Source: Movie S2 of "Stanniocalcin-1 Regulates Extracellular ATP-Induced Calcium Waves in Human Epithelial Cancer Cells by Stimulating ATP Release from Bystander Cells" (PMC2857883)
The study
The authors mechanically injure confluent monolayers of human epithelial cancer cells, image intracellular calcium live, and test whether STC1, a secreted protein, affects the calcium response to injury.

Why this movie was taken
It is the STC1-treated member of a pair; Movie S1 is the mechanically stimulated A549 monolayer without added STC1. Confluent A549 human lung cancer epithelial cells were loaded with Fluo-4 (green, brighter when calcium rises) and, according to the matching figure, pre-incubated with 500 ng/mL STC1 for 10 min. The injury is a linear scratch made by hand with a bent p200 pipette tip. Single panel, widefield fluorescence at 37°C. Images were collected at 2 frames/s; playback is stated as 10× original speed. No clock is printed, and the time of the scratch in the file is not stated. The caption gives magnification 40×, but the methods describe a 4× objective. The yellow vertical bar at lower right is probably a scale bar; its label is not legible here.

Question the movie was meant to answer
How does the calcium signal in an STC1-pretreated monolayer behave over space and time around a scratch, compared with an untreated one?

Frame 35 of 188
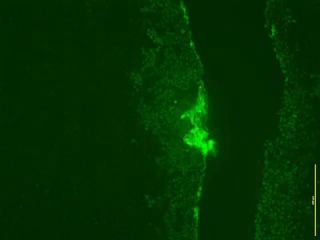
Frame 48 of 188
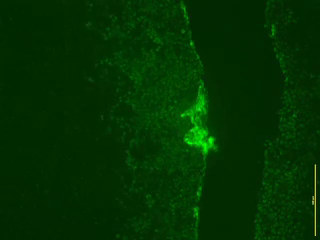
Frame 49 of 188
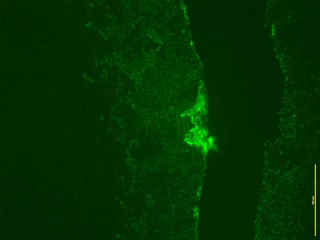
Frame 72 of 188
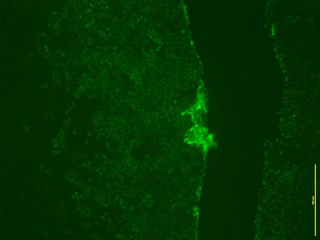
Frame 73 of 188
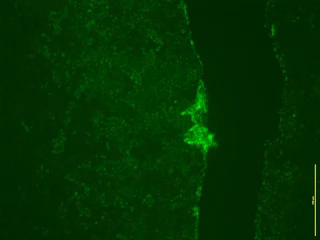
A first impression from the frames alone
The front travels far at a nearly constant speed, then slows sharply instead of decelerating gradually. Seen: the front recruits cells row by row and, by my earlier estimates, holds about 0.07 scratch widths per second for about 45 s after the scratch. It then falls to about 0.02 while still recruiting scattered cells more than five scratch widths out. Established knowledge: a threshold front driven by passive diffusion from one brief source should slow progressively and eventually stop. Inference: responding cells may release ATP and renew the signal, with the late slowing marking the point where renewal fails or too few cells reach threshold. STC1 could favour such release, slow ATP breakdown or lower the response threshold. Medium stirred by the tip is the main rival, and field moves and dropped frames add error to the speeds.

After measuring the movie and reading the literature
Calcium front moves steadily away from a scratch
In one scratched cancer-cell sheet treated with the protein STC1, a calcium signal moved away from one side of the cut at a nearly steady pace for about a minute and then slowed, too far and too evenly for diffusion alone, but the movies cannot tell whether cells relay it or moving liquid carries it.

Broken cells spill ATP and their neighbours answer with calcium. If ATP only diffused from the cut, the calcium front should slow from the start. The first reader saw a steady front and then a late slowing, and suggested a relay between cells.

What cannot be settled comes first. No movie here contains beads, ATP imaging, a flow control or a release blocker, so the cause is untested. What follows is one steady front in one scratch.

That front is real. With the camera still, from 3 to 38 s, it moves at 4.5-4.9 px/s with about 2 px residual; square-root curves miss by 6 to 21 px. All 4 row bands agree. Across the stage moves (registered) it continues to about 60 s, less securely: one 10 s window drops to 2.8 px/s as the front meets the field edge. Near 300 px, about four scratch widths, it slows to 1.3-1.7 px/s by the threshold measure. The break is at 61-65 s, later than stated, and half-maximum onsets show a milder change. Haze near a dark band, perhaps the well wall, may sharpen it.

Diffusion alone is too slow: at an inferred 7 um per pixel the front covers about 1.9 mm in 55 s.

Relay is not thereby shown. On the right side of the same cut, within the 32-51 px visible, the response weakens several-fold in 4 of 5 row bands, while the left keeps its strength. The fifth band lights quickly to the field edge. The other STC1 movie is clearer: 142 px left against 38 px right at 16 s. Left exceeds right in 3 of 4 scratches, but S1 leans the other way. In the antibody movie one floating object drifts left at about 1.8 px/s, slower than this front. Liquid stirred by the tip is thus my preferred carrier, at only about 45%; relay has 27% and a mixture 20%. Against flow, cells near and far rise about equally sharply.

Fast fronts occur in 2 of 2 STC1 movies and 0 of 2 untreated ones, too few to credit STC1 with the speed law; untreated S1 fits a slow line as well as a square root.

The source paper already plots the near-linear advance to 40 s (Fig. 1B), says it continues, and proposes ATP-release feedback. Figs. 6 and S1 add no speed law or flow check. The nearest other paper opened, on astrocytes, has a fast-then-slow wave and argues for diffusion. What remains is the late slowing in one movie and a caution: measure both sides of each cut, with beads.

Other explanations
(1) Regenerative ATP relay, alone or dominant: about 27%. For: steady speed, great reach, little broadening, fast fronts in 2 of 2 STC1 movies and 0 of 2 untreated, paper's STC1-raised ATP release. Against: right-hand front stalls in S4 and weakens in 4 of 5 bands of S2; S4 accelerates. Survives if the right side is opposed by flow or refractory.
(2) Flow and relay in comparable parts: about 20%. Fits all, not separable here.
(3) Passive diffusion: under 3%. With the camera fixed, residuals are about 3 times (offset sqrt) to 9 times (plain sqrt) those of a line. The explicit brief-source fit ran to its parameter bound, so it is not an independent test; the magnitude argument carries the exclusion and depends on the inferred pixel size.
(4) Stage moves, codec or dropped frames producing the steady phase: about 3%. They, with haze and defocus, may well sharpen the late break (about 35%).
(5) Bright debris at the left edge as a larger source there: about 2% alone; it could add to asymmetry, but speeds are similar in 4 of 4 row bands.

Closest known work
PMC2857883 (source, opened): same movie, near-linear distance plot to 40 s and ATP feedback. Left over: the slowing at about 61-65 s in 1 movie, the formal rejection of sqrt(t), and the left/right difference.
PMC5640625 (opened, passages), nearest other: astrocyte wave, 22.6 um/s near and 9.3 um/s far; argues the distal part is ATP diffusion without regeneration, and cites the opposed partially regenerative model (Macdonald 2008, not opened). Same fast-then-slow form and same question; differs in cells and gap-junction near phase.
PMC9586480 (abstract opening only): plant wound calcium waves by diffusion and bulk flow; same reasoning, different organism.
PMC13738708 (abstract opening only): endothelial laser-wound wave that progressively slows and ends at 197 um; contrast.
PMC8307140 (abstract opening only): lytic ATP release, including A549.

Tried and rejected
My earlier statement that the right side of S2 stops dead at about 45 px was too strong: a check shows weakening and slow creep in 4 of 5 bands, and a field-edge limit in the fifth. My earlier citation of a check for focus change near the dark band is withdrawn; that output was cut off, and the change is by eye only.
A brightness boundary crossing the cell-free gap of S2 was tried as a flow tracer and dropped: 1-2 grey levels, blocky, mixed with cell glow. S2 and S1 difference sheets gave no usable drifting object. Cell spacing to compare magnification failed for the main movie; cells look larger in S1 by eye, so pixel speeds are not compared between movies. The brief-source fit hit its bound. Automatic right-side thresholding at low rows saturated at the field edge. Fig. 1A's 0 s panel has a tip position not seen in the movie, so a missing frame at the scratch is possible.

